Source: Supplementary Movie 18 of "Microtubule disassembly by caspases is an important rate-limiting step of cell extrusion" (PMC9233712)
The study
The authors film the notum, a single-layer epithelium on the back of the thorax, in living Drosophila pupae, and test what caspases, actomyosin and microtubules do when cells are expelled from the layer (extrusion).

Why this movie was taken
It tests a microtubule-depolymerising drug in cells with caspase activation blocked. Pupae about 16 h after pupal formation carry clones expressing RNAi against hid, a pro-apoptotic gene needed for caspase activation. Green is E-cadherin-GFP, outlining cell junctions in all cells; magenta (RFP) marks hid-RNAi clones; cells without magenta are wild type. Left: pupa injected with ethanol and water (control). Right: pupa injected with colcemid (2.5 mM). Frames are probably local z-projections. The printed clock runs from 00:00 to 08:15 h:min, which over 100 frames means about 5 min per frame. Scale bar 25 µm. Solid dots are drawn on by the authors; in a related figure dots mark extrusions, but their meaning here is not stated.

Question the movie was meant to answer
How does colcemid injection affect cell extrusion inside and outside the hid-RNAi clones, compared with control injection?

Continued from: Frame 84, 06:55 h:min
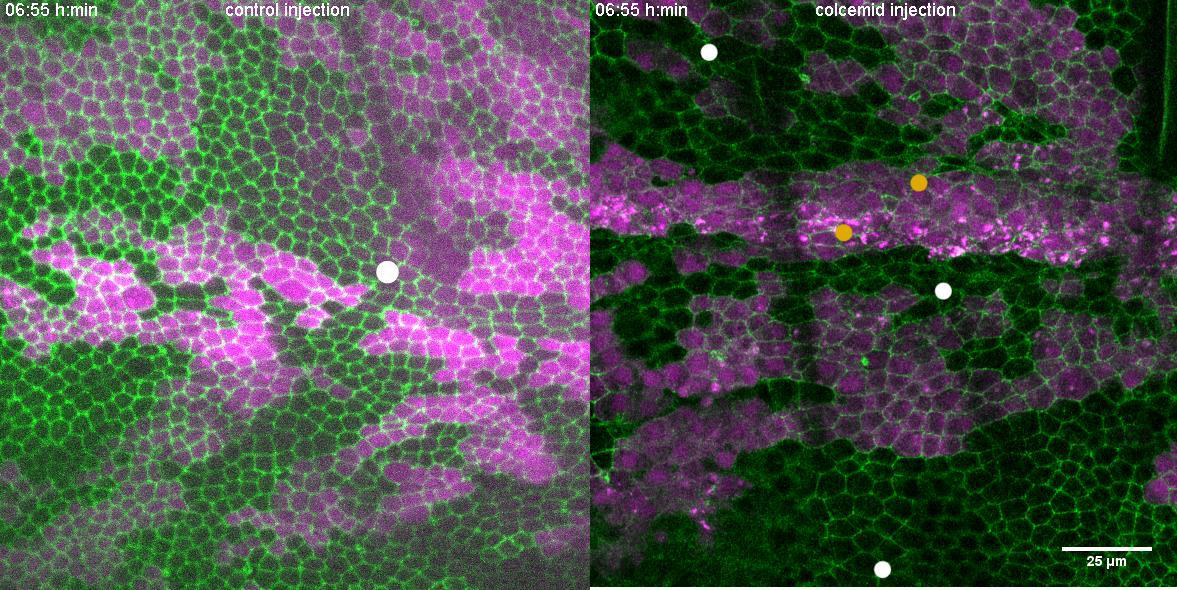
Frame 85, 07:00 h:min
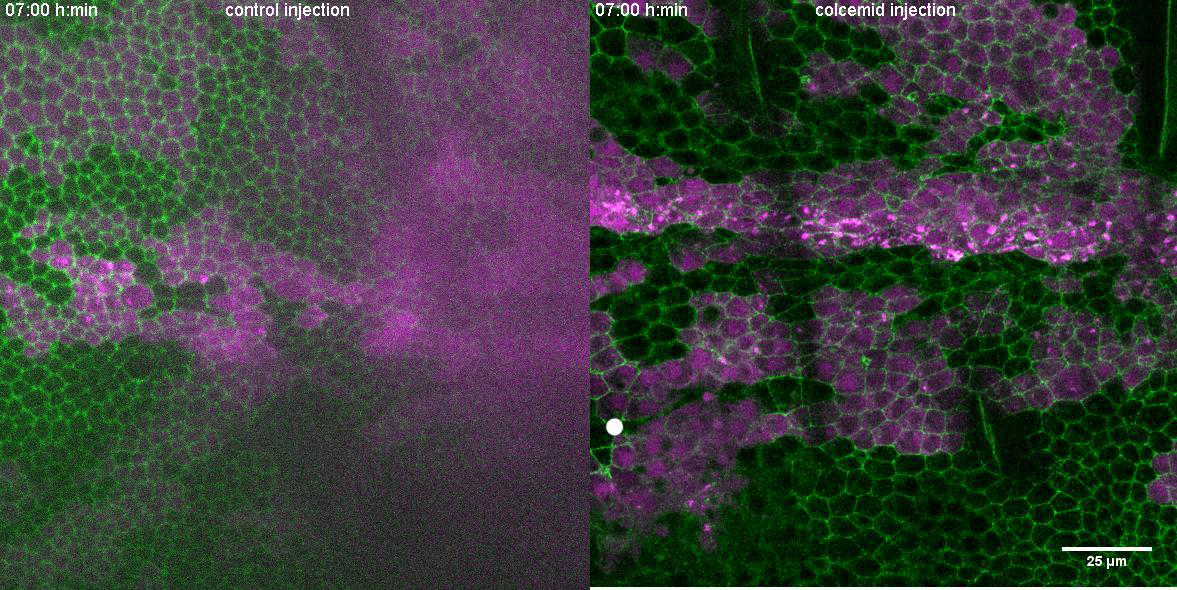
The control epithelium probably moved out of the imaged plane rather than coming apart. Within five minutes, E-cadherin outlines and the RFP edges of hid-RNAi clones blur together over about half the field, including across the clones and wild-type pockets beside the strip. Junction breakdown would be expected to spare the RFP, and the far side of the sheet keeps closed outlines. A twitch of the pupa or focus drift would explain so sudden a change. The absence of control dots in this frame therefore says nothing about extrusion there.

After colcemid, the burst in caspase-blocked cells pauses: the only dot is white, at the edge of a lower hid-RNAi clone, which fits another wild-type loss. One frame is too short to show a fall in rate. The clones keep their shape and the sheet stays sealed where junctions are resolved. Two dark patches crossed by thin bright lines appear abruptly among intact neighbours, so they are probably projection faults rather than wounds left by departing cells.

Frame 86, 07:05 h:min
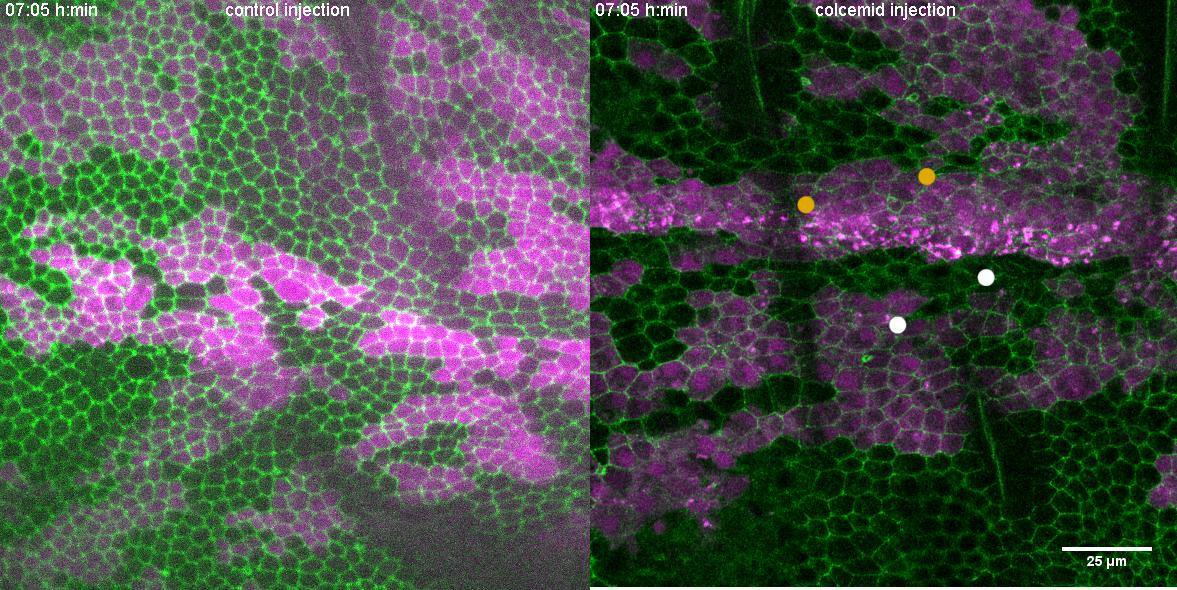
The caspase-blocked cells are probably still leaving after colcemid, so the pause at 07:00 was too brief to mark a real slowdown. If dots mark extrusions, two second-colour dots now fall in the compact hid-RNAi band, one inside it and one at its upper border. Of two white dots, one lies in the wild-type strip below the band. The other lies at the upper edge of a lower hid-RNAi clone, where wild-type cells indent it, so I cannot assign its genotype securely. Neighbouring cells leave no lasting gap, though band junctions are too faint to show apices closing.

The control sheet is intact: closed E-cadherin outlines and sharp clone edges return within five minutes, too fast for junction rebuilding, which confirms that the earlier blur was focal. With most cells visible again, it has no dots in either genotype. A large, rounded hid-RNAi cell beside the strip is probably entering mitosis, suggesting that these caspase-blocked cells are still cycling.

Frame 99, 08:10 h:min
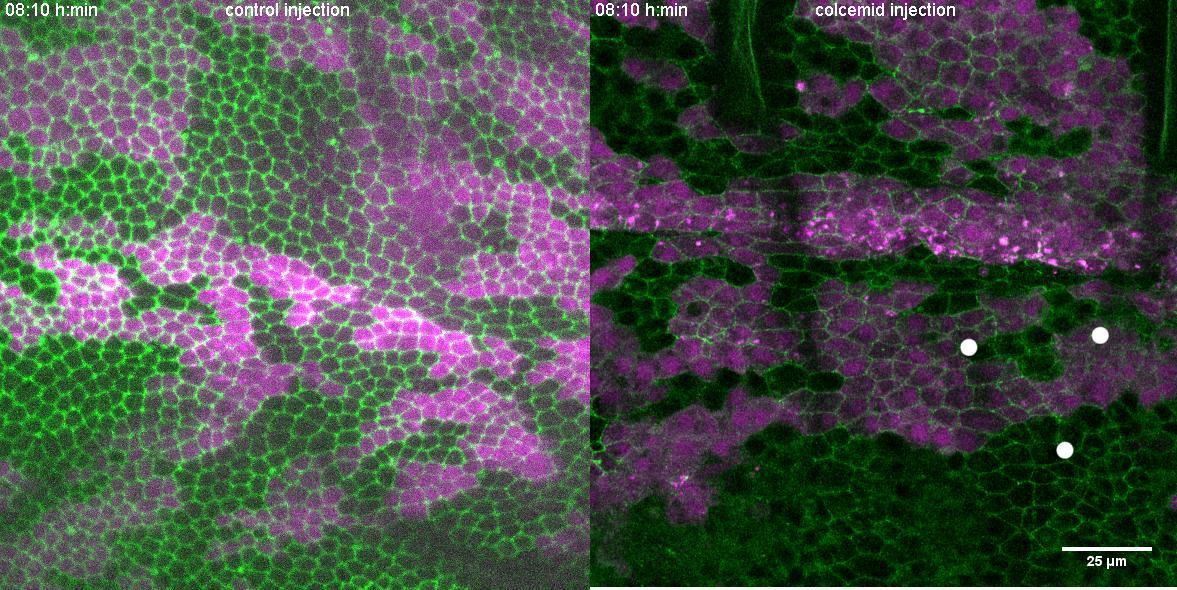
Colcemid-treated tissue still loses cells much faster than the control, but both of its genotypes now lose fewer than in the previous hour. If dots mark extrusions, it loses 27 wild-type and eight hid-RNAi cells, against four and one in the control. Five of the eight treated-clone losses come by 07:25 and the last at 08:05; they fall in the compact band, in lower clones and in the clone above. Perhaps the cells most prone to leave have gone, relieving crowding, but fading junctions could also hide events. Wild-type losses continue, including several among broad cells far below the clones.

In the control, losses stay in the stretched strip. The hid-RNAi loss (08:00) falls at a clone tip within about a cell width of a wild-type loss ten minutes earlier, so escape without colcemid is rare but real, probably aided by compression or incomplete knockdown. The rounded hid-RNAi cell beside the strip splits by about 07:15, and a neighbour in the same clone rounds by 07:30 and gives way to smaller cells by 07:45, so caspase-blocked control cells are still dividing. Both sheets remain continuous where junctions are resolved.

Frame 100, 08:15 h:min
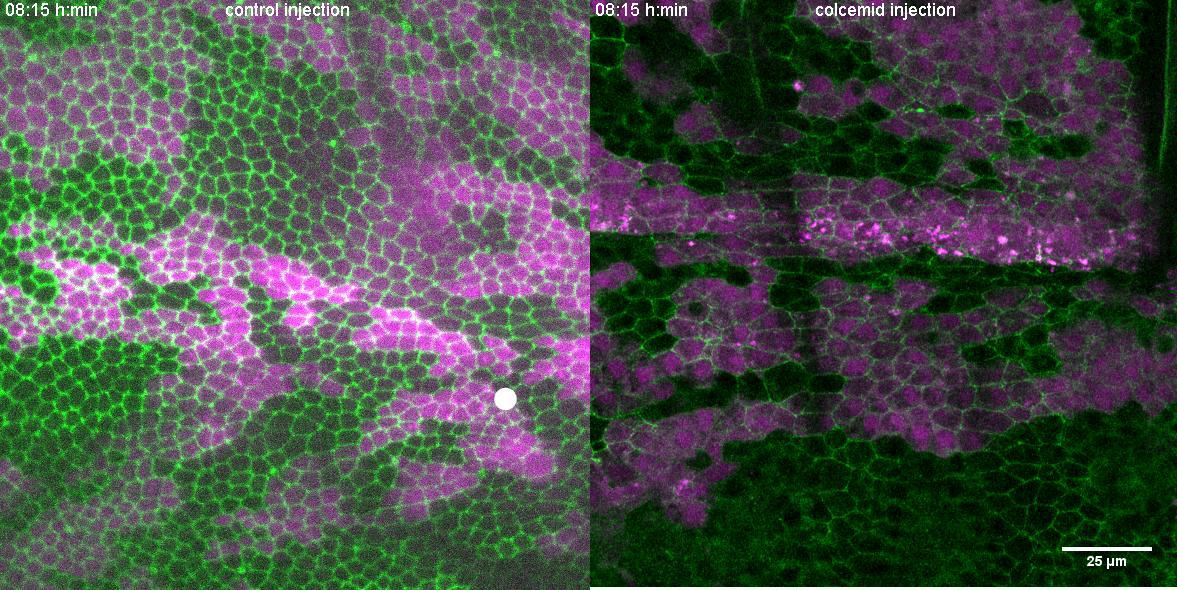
The last five minutes bring only one more apparent loss, in the control: a white dot at the border between a lower hid-RNAi clone and wild-type tissue, away from the stretched strip, so probably a wild-type cell. Colcemid-treated tissue has no dots, but one frame says nothing about rate. Where three wild-type losses were marked at 08:10, no hole remains and junctions are continuous wherever resolved, so neighbours appear to have kept the sheet sealed; much of the lower field is now too blurred to judge.

Over the whole movie, if the dots are read correctly, about 42 caspase-blocked cells left after colcemid, against three in the control. This fits microtubule loss being enough to permit extrusion without hid, perhaps replacing a step that caspases normally trigger. However, wild-type losses also rose, to about 162 against 61, no clear mitotic arrest confirms drug action, and each condition is one pupa. Bright RFP puncta in the compact band could be remnants of lost cells, but their depth and origin are unresolved.

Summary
The notum epithelium loses cells while staying sealed: neighbours close over each departing apex through E-cadherin junctions. In wild-type cells, caspase activation normally precedes this, and hid RNAi should block it. The account below assumes that white dots mark wild-type extrusions and second-colour dots mark hid-RNAi extrusions. Second-colour dots do fall on RFP-marked tissue, and several traceable apices close just before their dot (control 01:00, 05:15 and 05:25; colcemid 04:45).

In the control, both genotypes divided in a wave that raised the number of cell outlines by more than half by about 03:35; only occasional divisions followed. Losses were mostly wild-type (about 61), in or beside the stretched, crowded strip, at a fairly steady rate from 03:00, with hid-RNAi losses only at 04:10, 04:25 and 08:00.

The colcemid-treated sheet had two isolated losses before 02:15 and matched the control until about 03:35. Wild-type losses then climbed to about 47 per hour between 06:00 and 07:00. Losses of hid-RNAi cells began in the crowded band at 02:45–04:15, reached a clone with larger apices by 04:45, peaked at about 18 per hour between 06:00 and 07:00, and eased afterwards without stopping. Surviving treated cells broadened. Neither sheet visibly tore where junctions were resolved. The control's blurring at 07:00 was focal and reversed within five minutes.

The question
Colcemid was followed by more extrusion both inside and outside the clones. About 42 hid-RNAi cells were apparently lost, against three in the control, and about 162 wild-type cells, against 61. This supports microtubule loss permitting extrusion when caspase activation is blocked, although wild-type cells still left about four times as often.

The movie answers the question partly. The difference is clearest from 04:45 to 07:05, especially around 06:30 and 06:50. However, the dots are not defined in the movie, and few closures can be traced, especially in the crowded band. Each condition is one pupa with different crowding and clone layout, knockdown may be incomplete, and neither microtubules nor caspase activity is shown.

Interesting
1. Wild-type tissue below the compact band narrows after colcemid, to between a quarter and a half of its width by 08:15, while adjoining hid-RNAi clones persist. In a fixed window over this tissue, wild-type outlines fall by about 40% and hid-RNAi outlines by less than 20%. Caspase-competent cells are probably still lost preferentially, giving clones a relative advantage, though tissue flow and blur limit the counts. Tracking cell number, area and loss by genotype, with neutral clones as controls, would test this.

2. Control apices shrink by about 40% as cells divide, whereas treated cells show no clear divisions and broaden late, by about a third or more. Colcemid may prevent division, but I saw no accumulation of round arrested cells, and the treated sheet already looked small-celled at the start, so that pupa may simply have been past its division wave. Confidence is low to moderate. Stage-matched pupae with tubulin and histone reporters would separate arrest, failure to enter mitosis and a difference in age.

3. Caspase-blocked cells leave in bursts, sometimes side by side. In other notum work, ERK pulses around an extruding cell protect neighbours by shutting down caspases [PMC13687027]; cells leaving without caspases may not respond to that brake. Shared compression or drug exposure could also explain this. Confidence is low. Testing spatial clustering against randomised positions, imaging ERK and caspase reporters, and inducing ERK pulses optogenetically would help separate these explanations.

